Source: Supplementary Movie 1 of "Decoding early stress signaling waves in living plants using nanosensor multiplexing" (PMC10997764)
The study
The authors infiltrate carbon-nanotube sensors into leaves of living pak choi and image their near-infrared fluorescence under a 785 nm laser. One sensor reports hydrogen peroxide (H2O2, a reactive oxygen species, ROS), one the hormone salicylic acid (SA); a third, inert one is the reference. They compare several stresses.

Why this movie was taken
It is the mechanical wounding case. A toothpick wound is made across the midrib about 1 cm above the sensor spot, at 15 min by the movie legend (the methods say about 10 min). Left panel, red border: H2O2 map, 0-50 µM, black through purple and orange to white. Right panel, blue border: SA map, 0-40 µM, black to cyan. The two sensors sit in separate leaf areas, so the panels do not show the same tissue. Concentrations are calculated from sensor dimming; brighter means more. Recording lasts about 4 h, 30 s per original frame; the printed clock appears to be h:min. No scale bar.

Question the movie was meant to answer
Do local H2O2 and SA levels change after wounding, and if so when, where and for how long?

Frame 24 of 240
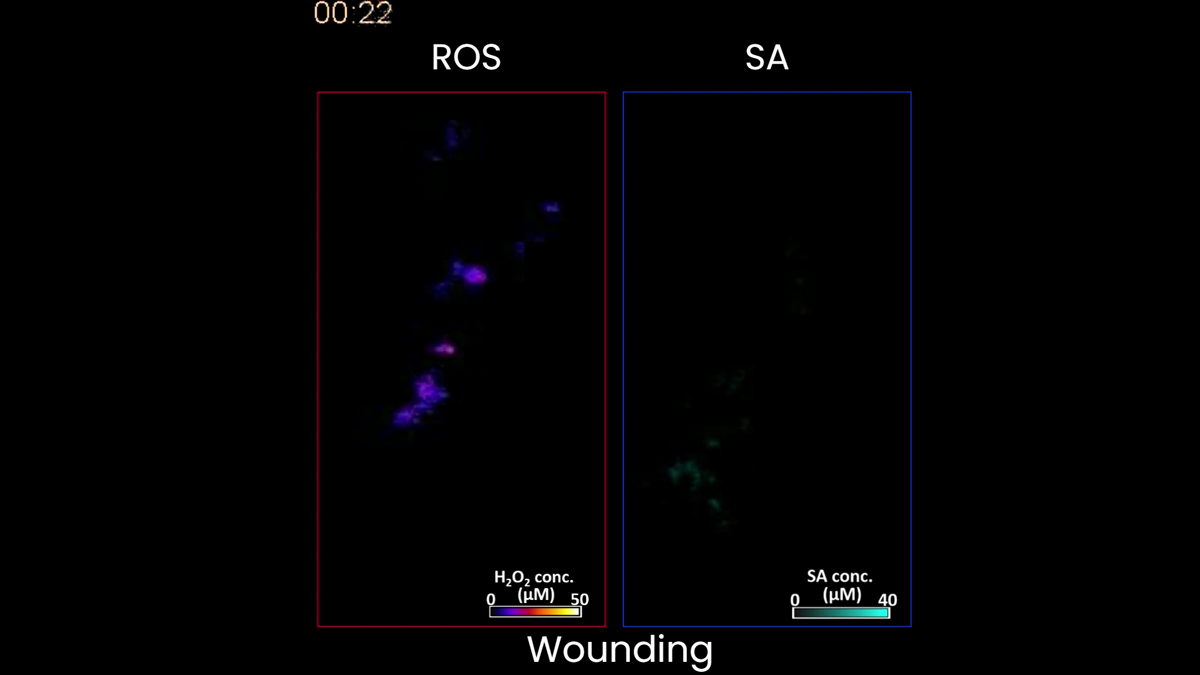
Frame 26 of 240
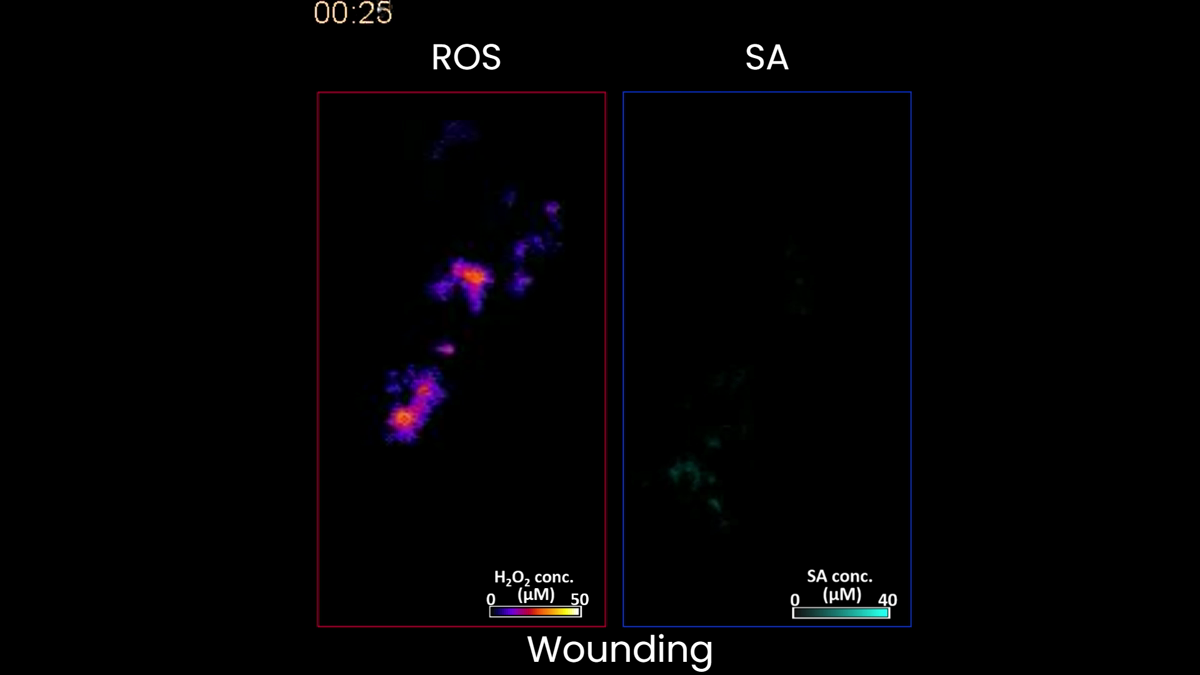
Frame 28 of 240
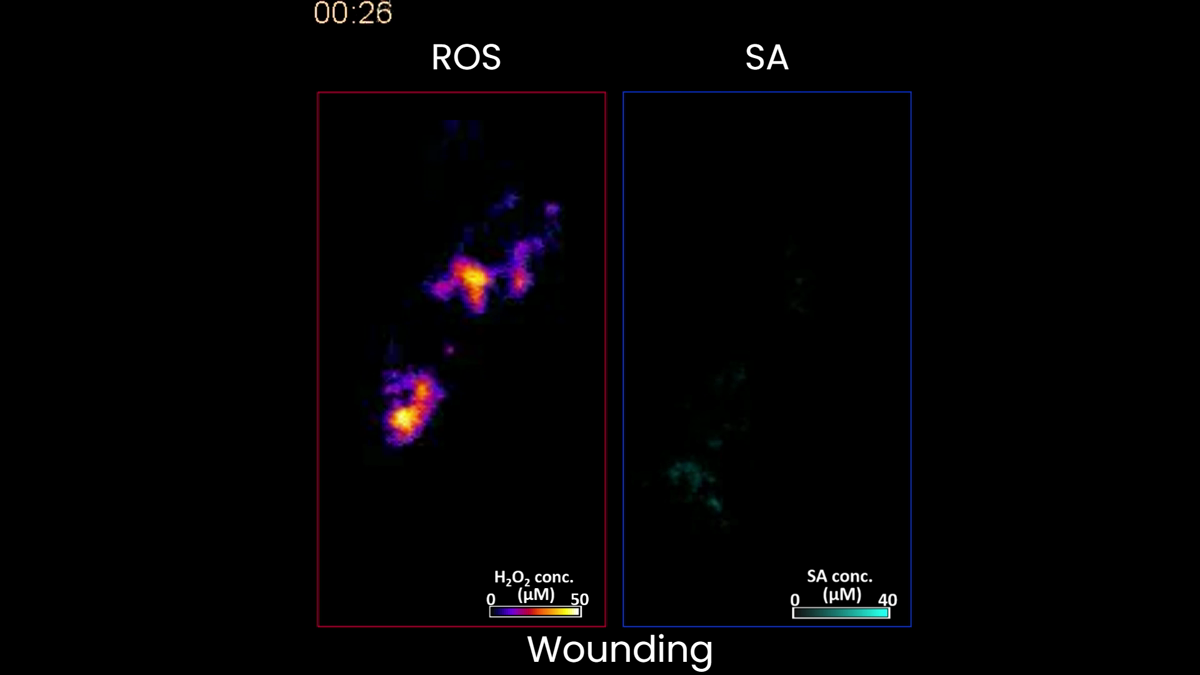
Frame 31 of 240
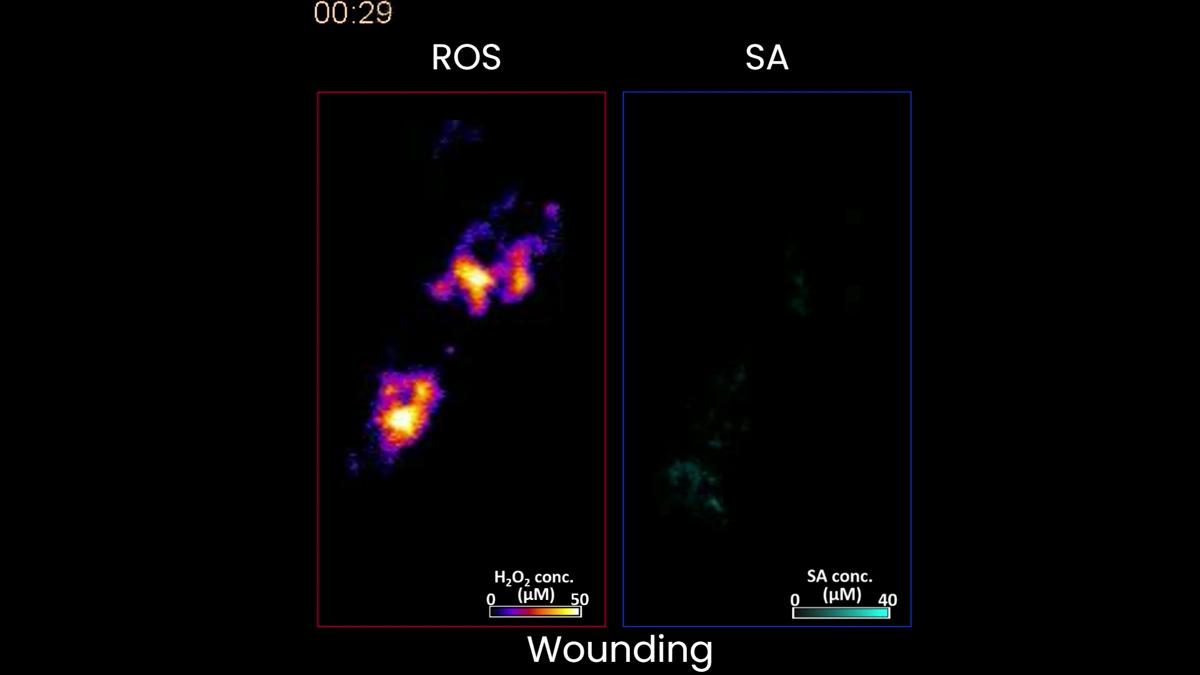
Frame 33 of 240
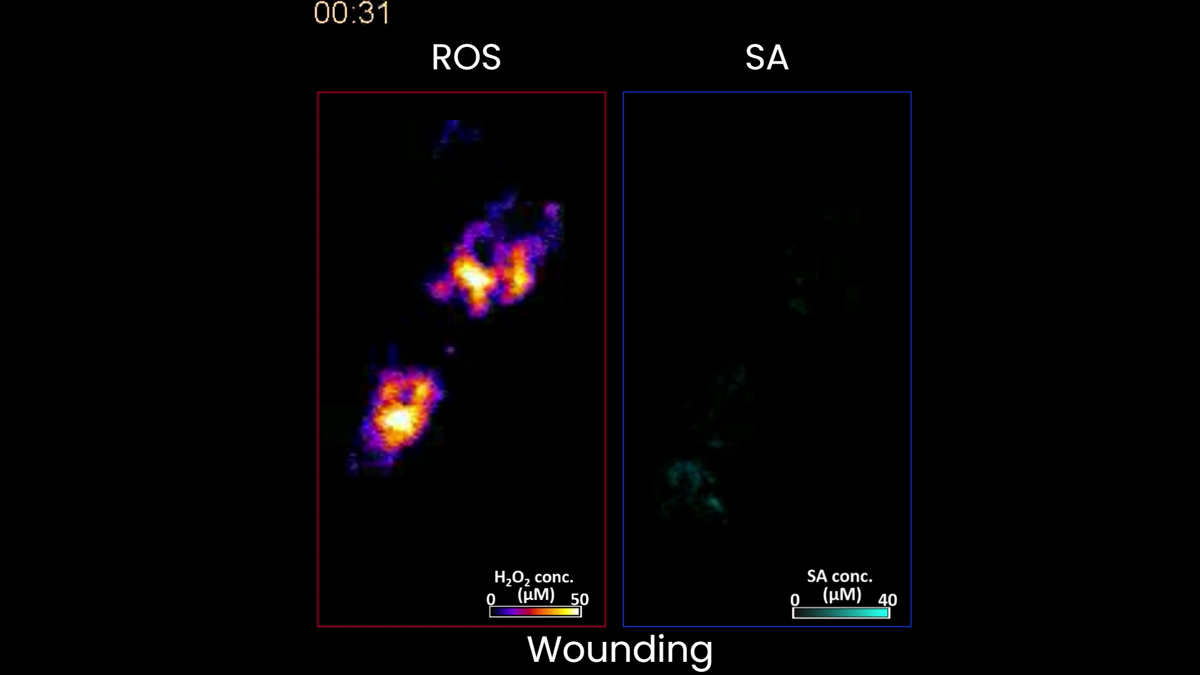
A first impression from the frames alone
A self-limiting H2O2 pulse travels outward in two directions from inside undamaged tissue, with recovery following behind it. Seen: both clusters light first near the gap (frames 21-24), peak at their cores around frames 31-33, then shift to flank and far tip (frames 37-43) on one side and to the outer rim on the other. The tissue nearest the gap clears first (frames 40-49). By eye, lower core and central core lie at similar distances from the isolated spot and peak together. The lower tip, about twice as far away, peaks several minutes later. Established: RBOH-calcium relays can carry ROS signals between cells. Inference: this looks like an excitable wave with a refractory tail rather than one diffusing cloud or one front entering from the wound side. The wound is about 1 cm away and the main rise starts within roughly 5-10 min, yet the pulse then needs about 20 min to cross part of the imaged field. That suggests a fast long-range trigger followed by a slow local relay. Uneven sensor loading, the infiltration geometry or slow leaf bending could give a similar order.

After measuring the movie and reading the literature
Wound peroxide pulse creeps outward from mid-patch
In one pricked leaf, a short hydrogen peroxide pulse about 1 cm from the wound moved in opposite directions through two parts of the sensor patch at roughly half a millimetre per minute, but its origin was never seen and may simply be where the sensor was syringed in.

This rests on one leaf, and the tests that would name a cause (moved infiltration site, inert sensor in the same patch, inhibitors, a second stimulus) cannot be run here.

A toothpick wound was made about 1 cm from a leaf patch loaded with H2O2 sensor, and the patch gave one peroxide pulse. The first reader saw it move outward from a dark gap in two directions. The pixels agree for both large clusters. In the lower one half-rise goes from about frame 27 near the gap to frame 37 at 8-10 mm, and half-fall from 38 to 49, with height and the 11 min width nearly constant. The central one shows the reverse direction, more weakly. A joint source about 1 mm from the isolated spot explains 83% of rise and fall timing; a single plane explains 25% and 4%. Random rotations rarely match it (p 0.007-0.03).

Several measurements temper this. The lower cluster alone fits a plane as well as a circle. Separate fits put each source at the cluster's own gap-facing edge. Central height falls with distance, and later pixels pulse for less time. The gap itself stays dark, so the origin is extrapolated, and the isolated spot is on before and throughout the pulse.

Meaning is therefore open. The lower cluster's steady height argues against a drifting peroxide cloud, but relay and sequential arrival of an elicitor both remain, and distance-time shape does not separate them (R2 0.91 linear, 0.88 square). "Undamaged tissue" is doubtful: Fig. 5a shows syringe marks inside the patch that, by rough registration, lie in or beside the gap. Outward order may trace infiltration; I rate this likeliest, at about 45%.

None of the 3 other-stress movies repeats the two-way pulse, though two high-light patches have orderly rises and heat shows similar rise-fall correlation. No second wounding movie was supplied.

The paper prints these maps and calls the event a wave, but plots the patch average. Its 0.19 cm/min is wound distance over lag, about four times the within-patch speed. A quick arrival followed by slow local spread would give both. Single pixels here last about 11-14 min, so the published 17 min average width may be broadened by transit; that is inference, since the average comes from three plants.

The nearest paper opened, Bellandi 2022, describes radial wound calcium and glutamate waves of similar initial speed that begin at the wound and slow. What is left as new is a one-leaf description of opposite H2O2 timing inside a distant patch. Lew 2020 was not opened and may already show something similar.

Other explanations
1. Regenerative H2O2 relay (RBOH-type excitable wave), about 20%. For: in the lower cluster height and width hardly decay and recovery follows in order; 7 mm in about 20 min needs an effective diffusivity near 1e-8 m2/s, several times free H2O2 (my estimate). Against: central height falls with distance; speed uneven; gap silent; no inhibitor, mutant, calcium or second-stimulus data.
2. Elicitor delivered by a vein at the gap, then spreading by flow or diffusion, about 15%. For: a horizontal streak later lights at the isolated spot (frames 76-117); bulk flow in veins is established. Against: no vein resolved; linear and square laws fit almost equally (R2 0.91, 0.88), so this cannot be separated from rival 1 by shape.
3. Two separate foci at the gap-facing edges, not one source, about 10%. For: separate fits land there. Against: matched rise times at matched distance.
4. Sensor or optical effect (drying of water-soaked tissue, bending), about 10%. For: no inert sensor in the same patch. Against: SA panel stable, signal reversible, buffer control average flat; the buffer average would not show a local effect that cancels.
5. Disfavoured: one front from the wound side (opposite travel, plane R2 0.25 or less); passive H2O2 cloud (lower height undiminished).

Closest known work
Nearest paper opened: PMC9586480 (Bellandi 2022, opened in passages). Local wound calcium and glutamate waves spread radially at an initial 7.5 µm/s (0.45 mm/min, similar to here, perhaps by chance). They start at the wound, slow with time and are explained by apoplastic diffusion. PMC10997764 (source, opened in passages): same data, one wound-to-sensor velocity. PMC12054841 (opened in passages): poroelastic model, fast xylem pressure change and slower tissue flow; no H2O2 maps in what I read. PMC13725256 (opened in passages): same sensors in pak choy under plant volatiles, patch averages; no within-patch travel in what I read. PMC9237702 and PMC10160378: search entries only, not opened. Lew et al. 2020, Nature Plants: known through citations, not opened; the likeliest place for an earlier spatial map.

LEFT AS NEW: in one leaf, a description of opposite-direction H2O2 timing inside a patch about 1 cm from the wound, with a within-patch speed. The mechanism is not established as new.

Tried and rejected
Whole-leaf drift (SA panel stable); display saturation (4-5% of pixels); a pure strength effect on delay (weak in the lower cluster, not excluded in the central); one plane front (R2 0.25 or less); growth from each cluster's brightest core (R2 0.69 and 0.43 for rise, against 0.83 and 0.54 from the spot). Not rejected: separate foci at the gap-facing edges. The same pattern was sought and not found in the other three stresses. A first half-time map without temporal filtering gave compression noise at the edges and was replaced.

